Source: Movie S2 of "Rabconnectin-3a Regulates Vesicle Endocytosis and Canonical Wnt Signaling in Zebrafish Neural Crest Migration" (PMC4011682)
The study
The authors study Rabconnectin-3a (Rbc3a), a large protein that associates with the v-ATPase proton pump of intracellular vesicles. They reduce it in zebrafish embryos with an antisense morpholino (rbc3a-MO1, which blocks translation) and examine neural crest cells, an embryonic population that normally leaves the neural epithelium and migrates.

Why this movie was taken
It is the morpholino-injected half of a pair; Movie S1 is the control. The embryo carries sox10:gfp, which puts cytoplasmic GFP in neural crest cells, shown here in greyscale (brighter means more GFP). Live anaesthetised embryo in agarose, spinning disk confocal, 40x objective, one panel, dorsal view, anterior to the left. Filming starts at about 13 hours postfertilization. The methods give z-stacks of about 40 µm every 2 min for 4 h; this file has 71 frames, so it may cover only part of that. No clock or scale bar is visible in the first and last frames.

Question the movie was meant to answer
How do GFP-labelled neural crest cells behave over time in an rbc3a-MO1-injected embryo (shape, protrusions, contacts, and any movement and its direction)?

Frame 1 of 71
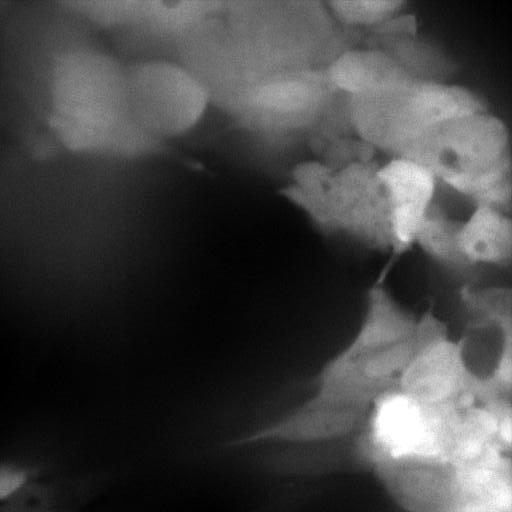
The cells in view are cranial neural crest, marked by cytoplasmic GFP from the sox10 promoter; the large dark area is tissue that has not switched it on, probably brain or optic tissue. Crest cells normally undergo an epithelial-to-mesenchymal transition: they change their cadherin adhesions, leave the dorsal neural epithelium and migrate away in streams. Adhesion proteins and signalling receptors cycle through endosomes that the v-ATPase acidifies, so lowering its partner Rbc3a tests whether this trafficking machinery is needed for crest cells to change contacts, become polarised and leave.

At about 13 hours, the crest sits in two crowded groups beside the dark area. Most cells are rounded and tightly apposed, with few free borders, but they are not all inert. One strongly expressing cell is teardrop-shaped and tapers toward a thin process that bridges the gap to the other group. That group's edge cells are flattened, and one draws out a long point anteriorly, so at least some cells can still polarise and build protrusions. Small dark spots inside several cells exclude GFP and are probably vacuoles or large vesicles, though the larger dark ovals may be unlabelled cells. A single frame cannot show whether these protrusions produce net movement.

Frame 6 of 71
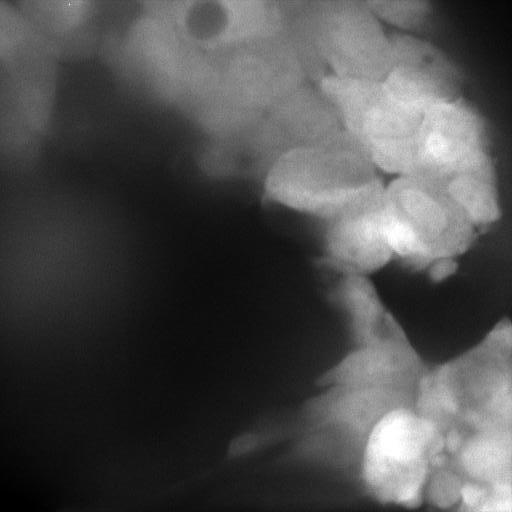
The crest cells are remodelling their edges and contacts, so Rbc3a loss has not frozen them, but this activity does not yet amount to a group leaving. The fine process between the two groups was lost within a frame. The gap then closed again mainly from the other side: the posterior crowd's blunt tip inched forward, while the strongly expressing edge cells opposite bulged toward it until they touched, walling the remaining dark space off from the large dark area. This needs cells that can deform and protrude, and probably some cadherin adhesion. In normal crest, collisions often make cells retract and repolarise, and it is too early to see whether this contact will persist.

The anteriorly pointed cell thickened, drew out again and is now faint, with no clear advance of its tip, so its protrusions look unproductive so far. The opposite group has become a compact cluster of rounded cells, with a small round body at its edge that may be a bleb or fragment. Focus shifts make single cells hard to follow and brightness unreliable as a measure of expression.

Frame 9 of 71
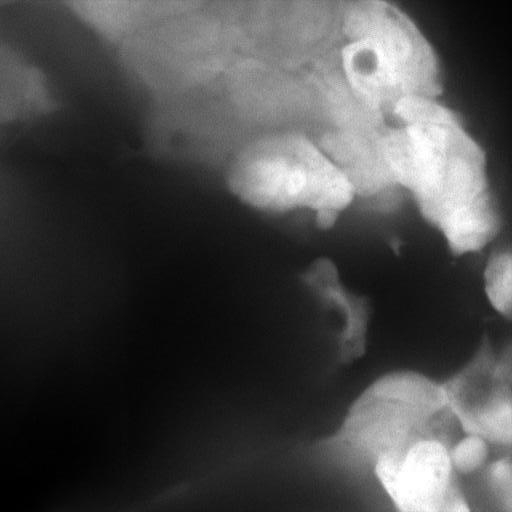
The contact that bridged the two crest groups did not last, so adhesion here can be lost as quickly as it forms. The link to the opposite group broke first, leaving a thin, curled process. The bridging cell then bulged on one side and, by now, stands apart from both groups as a lobed cell around a dark inclusion, so the tip that touched was probably a separate cell rather than part of the crowd's edge cell. Such letting go could be contact-driven retraction, which normal crest also shows, but the cell has not polarised in a clear new direction. It may also still be attached above or below this plane.

The opposite group's free edge keeps reshaping without dispersing, and a short, blunt, bleb-like stub projects from one bright cell. Large GFP-excluding spaces ringed by cytoplasm look more like vacuoles than unlabelled neighbours. Their cause is open: control crest filmed the same way also carries round GFP-excluding spaces, so they cannot be read as a sign of disturbed endosomal trafficking without a count by cell, and engulfed material could look similar.

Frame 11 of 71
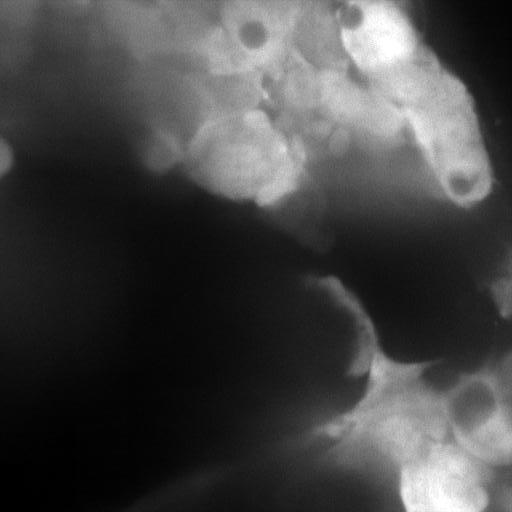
The smaller crest group has swapped rounding for spreading. Its dome-shaped edge cells first stayed rounded, then by now flatten into a sheet with concave, taut-looking margins and several drawn-out corners. One corner reaches the isolated former bridging cell, now a thin crescent around a dark space, so contact appears to have been regained within about a frame interval. That fits actin protrusion followed by new adhesion under tension, although a connection just outside the earlier plane could have come into focus.

The larger group does not advance to meet it. Its blunt stub is gone, while small round bodies crowd its edge, suggesting short-lived blebs or shed fragments. Its outer cells form a smooth, finger-like projection with a rounded tip that holds a large GFP-excluding space, probably a vacuole, and no broad lamella is visible there. The group's shift away from the gap could be tissue drift. So the cells remain protrusive and adhesive, but show no shared direction of migration yet.

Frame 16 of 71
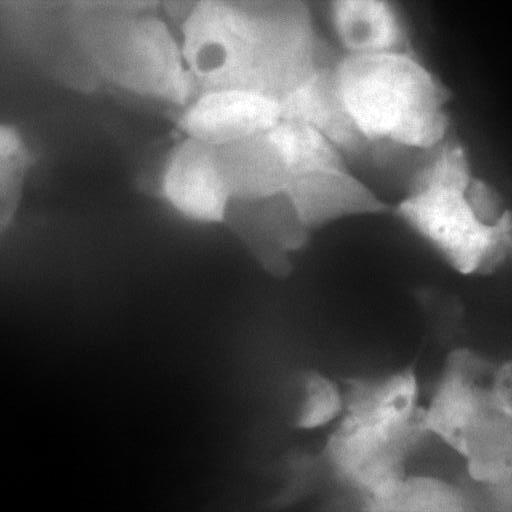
The larger crest group's edge cells are switching quickly between rounding and spreading, so they can make and rebuild protrusions but do not hold a front. One edge cell became a smooth oval, then an angular cell with a brief spike. By now a wedge-shaped cell at that edge tapers to a point touching a bright, lobed cell at the outer margin. The rounding probably reflects high cortical actomyosin tension with weak attachment, and the spreading renewed actin protrusion and adhesion. The finger-like projection has resolved into a rounded cell and this separate lobed one, though a focus change could contribute.

A strongly expressing cell briefly showed four round, GFP-excluding spaces in one cytoplasm, which strengthens the vacuole reading but not its cause. In the smaller group, the crescent cell drew back into a dim stub against its neighbours and was lost from view, by retraction or a focus change. Beside it a different, very bright cell appeared as a compact oval, and a half-moon cell now stands at that corner, while gaps opened between its neighbours. Neither group has clearly advanced across the gap.

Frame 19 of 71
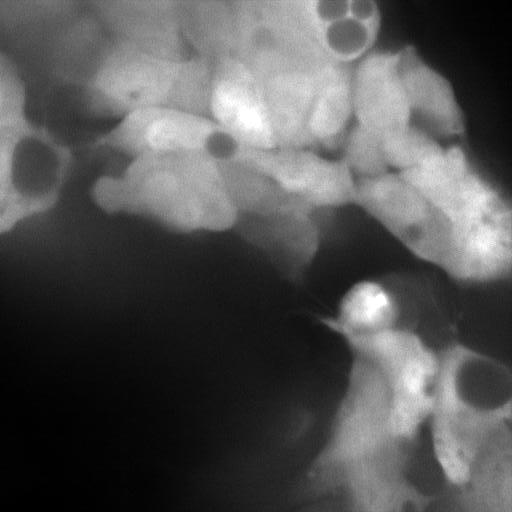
The larger crest group lost and then rebuilt a contact within a few frames, which again points to unstable adhesion rather than an inability to adhere. The wedge cell's point let go and its lobed partner rounded into a smooth oval. Small round bodies, probably blebs or fragments, then dotted the gap before elongated cells closed it again, though a focus change may have helped.

The smaller group now sends fine, filopodium-like processes from its tip into the gap, and its margin sits closer to the larger group. A blunt lobe also extends anteriorly from the larger group, so the protrusions still point different ways.

A compact, very bright sphere with dark internal patches appeared abruptly at the smaller group's tip. It could be a dying cell or a detached fragment, but it may have come from another plane. One cell now holds three large GFP-excluding spaces separated by thin cytoplasm, further supporting vacuoles; whether they are swollen endosomes remains a guess.

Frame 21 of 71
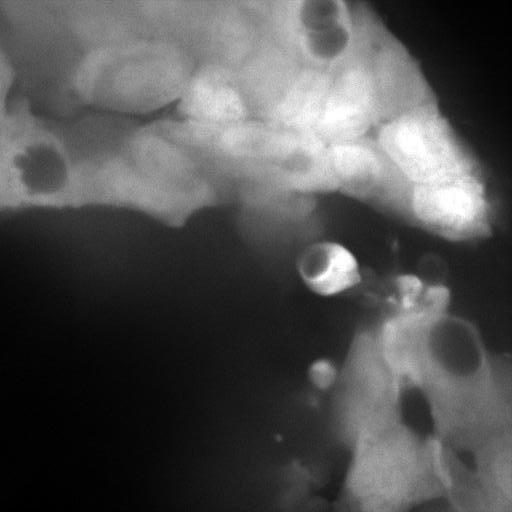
The smaller crest group is shedding, or nearly shedding, a cell into the gap instead of advancing as a front. The bright sphere at its tip separated within one frame interval as a smooth oval with a large GFP-excluding space. It now tapers back toward the group, with faint strands and lobed, bleb-like pieces in between, so a tether may remain. Its sharp outline and retained GFP suggest an intact membrane, favouring a rounded, vacuolated cell or large fragment. A second, smaller body beside the group makes early death plausible, but neither shows clear break-up.

A forked, filopodium-like process briefly spanned much of the gap, then was reduced to a remnant, another probe without a lasting contact.

The larger group instead became more cohesive: its blunt anterior lobe merged with the neighbouring vacuolated cell, and dark spaces between its outer cells closed, though focus may contribute. The three-part vacuole now shows two joined compartments, possibly through fusion or a different optical section.

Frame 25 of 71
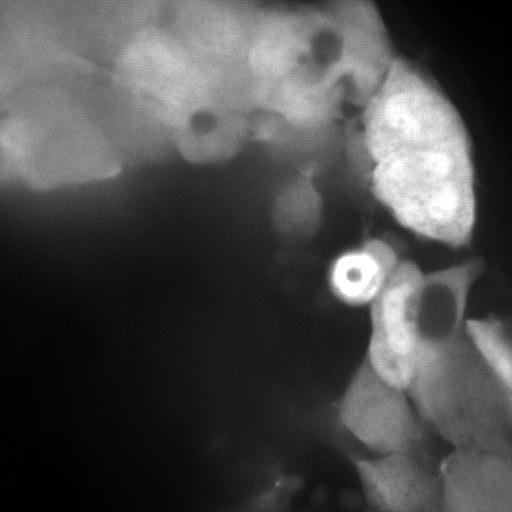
The smaller crest group probes in changing directions without committing to one. Its tip cell, stretched around one large, persistent GFP-excluding space, elongated until a short strand joined it to the larger group. The strand was gone one frame later, although the groups still lay very close. A neighbour then threw a thick arm anteriorly over the bright sphere, with a fine process at its end. By now the arm is gone and the vacuolated cell points posteriorly, so actin protrusion works but polarity does not persist.

The sphere did not leave, as I suggested earlier. It compacted into a very bright ring with a small dark centre and lies against the group again, which makes a dying cell or fragment more likely. The arm might have been an attempt to engulf it; crest cells elsewhere clear debris, but no uptake is visible.

In the larger group, the brightest edge cells have drawn into a compact oval, with gaps opening beside them, probably from local loss of adhesion or a focus shift. They have not crossed to the other group.

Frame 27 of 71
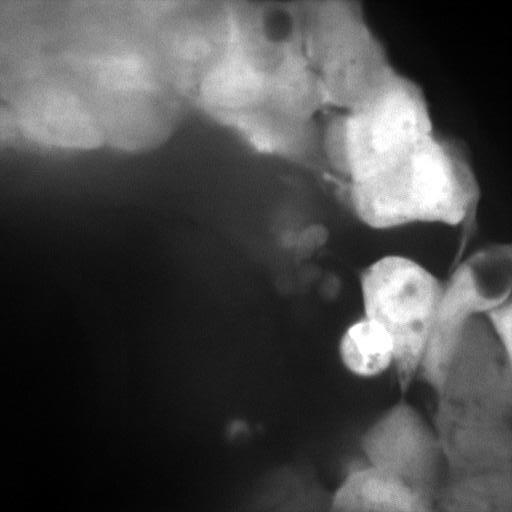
The smaller crest group is loosening at its tip without releasing a migrating cell. A gap opened behind the bright tip cell, and its broad contact with the cell behind narrowed to a thin neck, then a single point between two tapered ends. That suggests residual adhesion under actomyosin tension. Beside it, the vacuolated cell has stretched further posteriorly, carrying its large GFP-excluding space at the far end, so its direction held slightly longer than earlier probes.

The bright sphere seemed to merge with the tip cell for one frame, but now sits on its flank with a sharp border and patchy interior. Overlap or attempted engulfment could explain this; stable uptake is not shown. Several small round bodies now lie in the gap, where one larger body was clearer before, making blebbing or fragmentation of a dying cell more plausible.

The larger group's bright oval became blocky, and a fine strand now runs from its outer edge to the vacuolated cell, another slender contact rather than an advancing front.

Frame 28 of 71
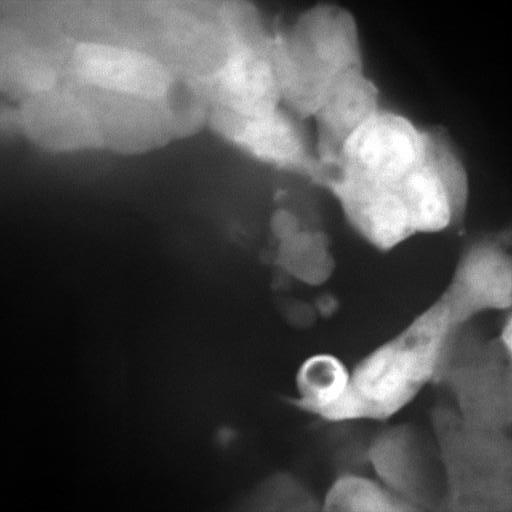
The tip cell of the smaller crest group has polarised strongly, the clearest front-to-rear axis yet. Within one frame interval it changed from a dome tapering to a point into a long, slanting body, with a fine process at its anterior end and its rear still broadly joined to, or overlapping, the neighbour that held the large vacuole. The point contact behind it has gone; losing that tension may have let actin protrusion stretch the cell, which now lies farther from the larger group. One elongation is not yet migration.

The bright sphere shifted with the tip cell and sits in the crook of its leading end, suggesting adhesion or an early phagocytic cup, though its border remains distinct. Its interior now appears as one large GFP-excluding space, through vacuole change or a different optical section.

The strand to the larger group is gone, leaving a dot at that edge. The larger group's brightest cells have rounded into lobes with one blunt point. Larger rounded bodies now cluster in the gap, consistent with blebbing or fragmentation, but focus may have revealed them.

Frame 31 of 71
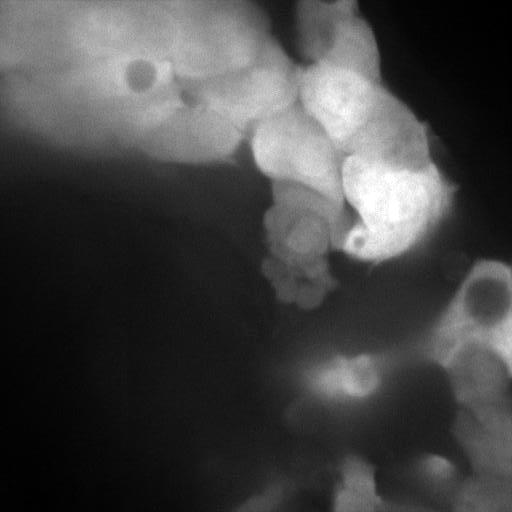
The smaller group's tip cell kept its anterior-pointing axis for a couple more frames but stayed tethered, so polarity lasted longer without release. Its body became a spindle joined by a narrow neck, with a visible cell boundary, to the vacuolated neighbour, which suggests an adherens-type contact under tension. By now the tip cell is blurred and its link faint, probably because it left the focal plane; detachment is not shown.

The bright sphere broke into intense internal lumps while pressed into a notch in the tip cell's front, then was no longer distinct. This favours a dying fragment, possibly being engulfed, but loss of focus could also hide it. The tip cell's small GFP-excluding spaces became more numerous but were partly present before, so they are not evidence of uptake.

The bodies in the gap now form a grape-like cluster against a dim cell of the larger group, so they are probably blebs of one cell rather than scattered fragments. Blebbing need not mean death: normal zebrafish crest cells round up and bleb before they become protrusive (PMC8296657), so this cell may be at, or held in, that early step. The larger group's bright edge passed from dome to wedge to curved lobe with a hair-like process, again without clear advance.

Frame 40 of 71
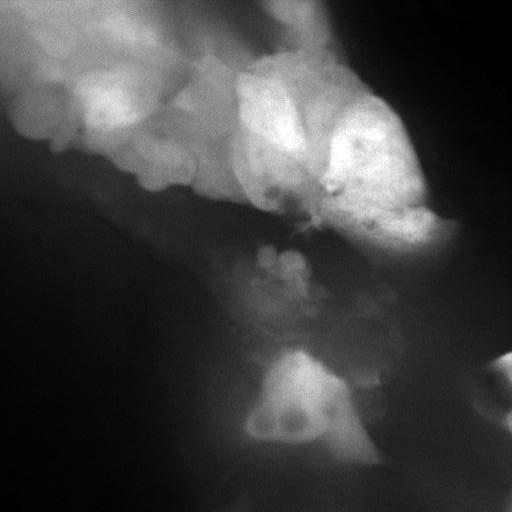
The larger crest group's edge cells keep reshaping and resealing their contacts, while the grape-like blebbing cell beside them has separated. The brightest edge went from wedge to smooth oval to angular block, then split into lobes around a dark opening bridged by thin points. Within about three frames the opening narrowed and closed, and a flat, broad foot now spreads posteriorly below the bright block, with a fine, branched process near the closure. A faint line across its top suggests that this foot may be a neighbouring cell rather than part of the block. This suggests renewed actin protrusion and adhesion rather than coordinated departure. The group's medial margin has meanwhile become scalloped.

The grape-like cell smoothed after losing its visible attachment, then became lobed again. Such reversible lobes are what live blebbing looks like, as in crest cells early in their transition, and argue against immediate break-up; whether the cell later dies cannot be told.

The smaller group largely left view abruptly, so focus or drift is likelier than migration. Two cells later appeared in the gap: one, now triangular with several GFP-excluding spaces, overlaps a tapered spindle cell. They look separate in this plane, but release from either group is not shown.

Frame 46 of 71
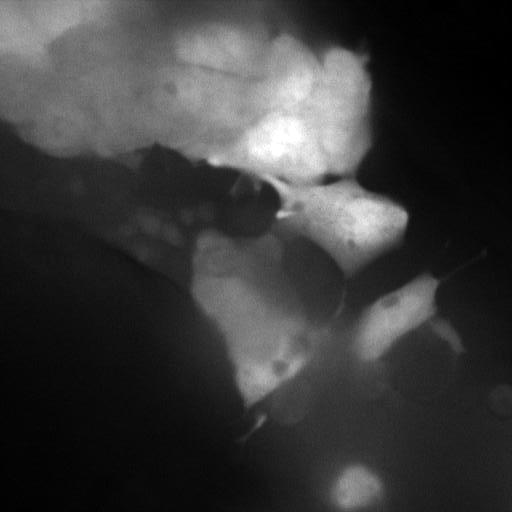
The larger crest group is now partly releasing a cell, the nearest thing to delamination so far. Its broad foot is clearly a separate cell: the boundary sharpened, then a gap opened, and the cell changed from a flat lens to an angular body. It remains held by a thin strand to the group's margin and a short posterior contact, which suggests that most adhesion was lost while a few junctions still bear tension. A fine process curves from it into the gap.

There, the spindle cell briefly reached the foot with a thick process, withdrew it, then elongated posteriorly with a long filopodium, holding that axis for about three frames. The triangular cell broadened, while small round bodies lined its edge and then dimmed, making the single grape-like cell harder to follow.

In one cell of the larger group, two GFP-excluding spaces became lobed, then one round space, probably by vacuole fusion. Loose cells can polarise, but sustained migration is not yet shown.

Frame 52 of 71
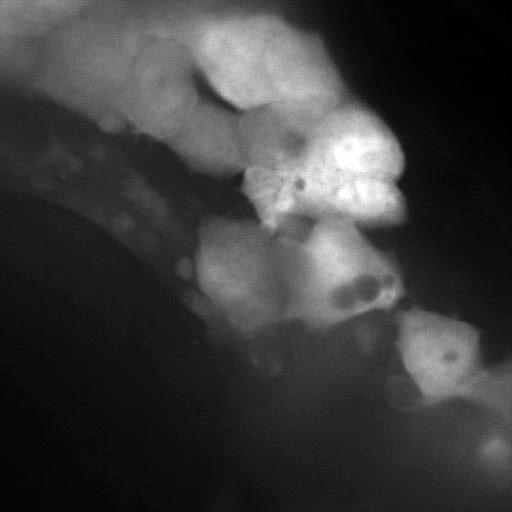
The larger crest group has reclaimed the cell it seemed to be releasing, so my "nearest to delamination" reading was too strong. Within one frame interval its gap closed into a broad contact. The cell, traceable by one small, persistent GFP-excluding space, then settled into a compact bright mass with its neighbour. A cleft has returned, but they stay joined. Residual junctions under tension probably pulled it back. It still protrudes: a rounded, bleb-like knob on its medial side gave way to a ridged veil, probably an actin ruffle, reaching toward the gap cells.

The spindle cell lost its long axis, spread into a kite with a posterior process, touched the vacuolated cell, then separated and became polygonal. It sits farther posteriorly and meets another cell there, so modest movement is possible, but one displacement amid drift is weak evidence.

The triangular mass now appears as a dim, rounded cell and a brighter, angular one, whose clustered vacuoles look larger, through swelling, fusion or a focus change.

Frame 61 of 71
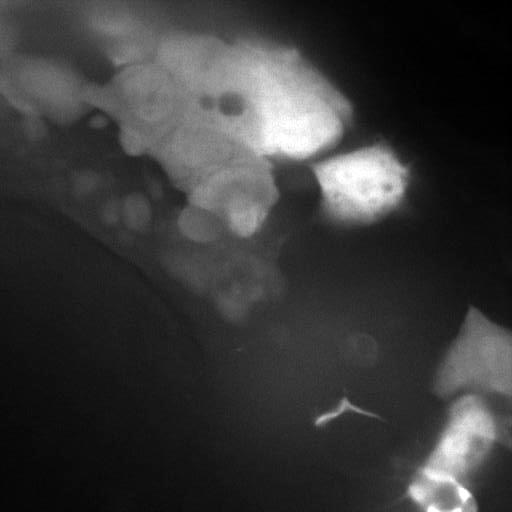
The vacuolated cell in the gap polarises away from the larger crest group, then loses that axis, so shape change again outpaces migration. It first pressed its flank against the group's edge, then drew into a teardrop with a fine process pointing toward the dark tissue, keeping that axis for about four frames while a lateral contact held it. By now the probable same cell is compact and polygonal, its process gone, with a narrow gap beside the group. Contact loss and actomyosin-driven retraction would explain this. Its large GFP-excluding spaces are no longer visible, probably because the optical section changed, so identity is not certain.

The larger group closes its internal cleft and forms a smooth dome, favouring cohesion over dispersal.

The polygonal posterior cell spreads and sends out short spikes. Beside it, an intensely bright, compartmented ring has appeared, attached to a stretched cell. It resembles the earlier dying-looking sphere and could be that body returning to view; the attachment might be engulfment, but uptake is not shown.

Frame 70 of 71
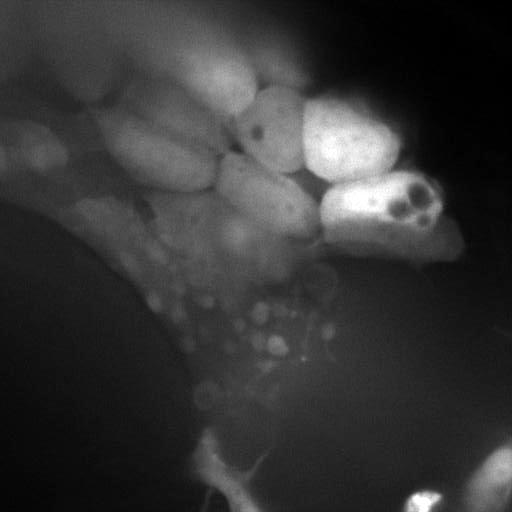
The larger crest group has taken the loose cell back into contact, so separation again proves reversible. The cell first became a triangle with a posterior-pointing process, an axis held for about three frames, while a dim group cell and then a bright edge cell closed the gap to it. The process then gave way to a blunt end, and the two bright cells now lie side by side along a smooth, broad boundary. Lasting contact of this kind fits crest that has not finished its cadherin switch: in frog, most premigratory crest cells stay together after meeting, whereas most migratory ones part (PMC4552721). No adhesion molecule is imaged here. Three GFP-excluding spaces reappear in the loose cell, supporting its identity as the vacuolated cell and an optical-section explanation for their absence. A dim, flat skirt beneath it could be a lamella or an underlying neighbour.

Other group cells resolve into smooth ovals with small corner gaps, through rounding or a focus change. Many small round bodies and fine strands now fill the gap near the dark tissue, consistent with blebbing or fragmentation. Beyond them, a newly visible elongated cell carries a branched process, so polarisation remains possible. The group has shifted posteriorly by only about a quarter of a cell length, while the rounded edge of the dark tissue moved the other way. Simple drift of the whole field does not explain that, but tissue movement or a change of depth could; directed migration is still not shown.

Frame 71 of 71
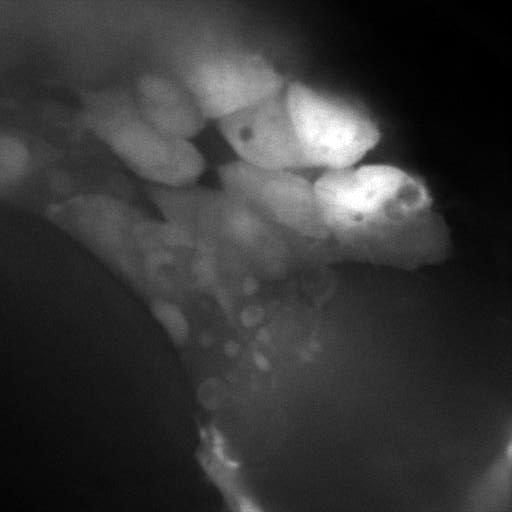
The larger crest group ends the movie still joined together, its cells reshaping against one another rather than leaving. The upper bright cell turns from a rounded block into a wedge pointing anterolaterally, its flank pressed along the dim one-vacuole cell. Its broad contact with the vacuolated cell shortens as that cell domes up, while the vacuolated cell now meets its dim neighbour more broadly. Junctions are probably being exchanged under actomyosin tension, and the spaces between more anterior cells widen, though focus may contribute.

The vacuolated cell's bright cytoplasm now grades into the dim skirt, slightly favouring a lamella over an underlying neighbour. The group has slipped slightly anteriorly as a unit, and the edge of the dark tissue slipped with it, so this last step is drift and not cell movement. The elongated cell near the dark tissue no longer shows its side branch and carries intense lumps at its tip, perhaps ruffles or attached debris.

Across the movie, these cells protrude, polarise briefly and make contacts, but sustained directed migration is never shown. In the paired control, many crest cells are long, lie across the body axis, and the labelled population moves steadily across the field until one side of it is nearly empty. The contrast fits a loss of directed migration after the morpholino, though two embryos, possibly imaged at different positions and depths, cannot prove it.

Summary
Cranial neural crest cells normally loosen their cadherin junctions, polarise actin protrusion and migrate away from the neural epithelium. Rbc3a works with the v-ATPase on the vesicles that traffic adhesion proteins and receptors, so its loss could disturb these steps. Times assume 2 min per frame from about 13 hours.

At the start, crest cells lay in two crowded groups. Through about 50 min they remodelled their edges, rounded, spread and built thin contacts that soon broke. At 52–60 min a tip cell of the smaller group polarised but stayed tethered while visible, and a bright, possibly dying sphere broke into lumps against it. A cell beside the larger group blebbed repeatedly. By 78 min the smaller group had mostly left view, probably through focus or drift. At about 90 min a cell hung from the larger group by narrow contacts, but it regained a broad contact one frame later. A loose vacuolated cell polarised briefly, separated at about 120 min and was back in contact by about 130 min. At 140 min the larger group was still cohesive, with small round bodies in the gap.

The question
The movie answers it for shape, protrusions and contacts, less firmly for movement. Crest cells change shape constantly, extending filopodium-like processes, lobes and possible ruffles, so protrusion itself works. Contacts form and break within frames, and partly separated cells rejoin the group (frames 46–52, 61–70). Several cells polarise, but in different directions and usually for only a few frames (28–31, 46, 61, 70). The larger group never disperses or advances as a front. Its late posterior shift was about a quarter of a cell length and is not explained by simple drift of the field; the small slip back in the last frame is drift. I saw no sustained directed migration.

The control (Movie S1) looks different: many of its crest cells are elongated across the body axis, and over the same number of frames the labelled population moves across the field until one half is almost empty. In the morphant the centre of the labelled population shows no such steady shift across the axis. This supports a defect in lasting polarity and directed movement rather than in protrusion. It is one embryo of each kind, with focus changes, drift and perhaps different positions, so migration outside this plane and an effect of the morpholino itself are not excluded.

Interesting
1. Large, round GFP-excluding spaces recur inside crest cells (frames 16, 27, 71). I am confident they are intracellular in several cells. Control crest cells also carry round spaces, though the morphant's largest and clustered ones stand out by eye, so swollen endosomes from faulty acidification are only a possibility. Counting them per cell in 3D in both conditions, with Rab5, Rab7 or Lamp1 reporters, a pH probe and *rbc3a* mutants or mRNA rescue, would test this.

2. Nearly released cells return to broad contact (frames 46–52, 61–70). In frog, most premigratory crest cells stay together after meeting, most migratory ones part, and extra E-cadherin impairs crest migration and dispersion in zebrafish (PMC4552721). Rbc3a loss could therefore leave E-cadherin junctions that reseal. I am fairly confident of the recontact, much less of the mechanism. Membrane-labelled tracking in 3D, live E- and N-cadherin imaging and laser cutting of the thin links would test it.

3. One cell beside the larger group blebbed reversibly (frames 28–40), and small round bodies filled the gap late (frames 70–71). Normal zebrafish crest cells round up and bleb before becoming protrusive, and *pk1* mutants bleb for longer and stay clustered (PMC8296657), so blebbing may mark cells held at an early step. Death is the alternative, most plausible for the bright sphere that broke into lumps (frames 27–31). Confidence is moderate for blebbing or fragmentation, low for engulfment. Timing the bleb phase in both conditions, annexin V or caspase reporters, membrane labelling and p53 co-knockdown, to reveal morpholino toxicity, would help.

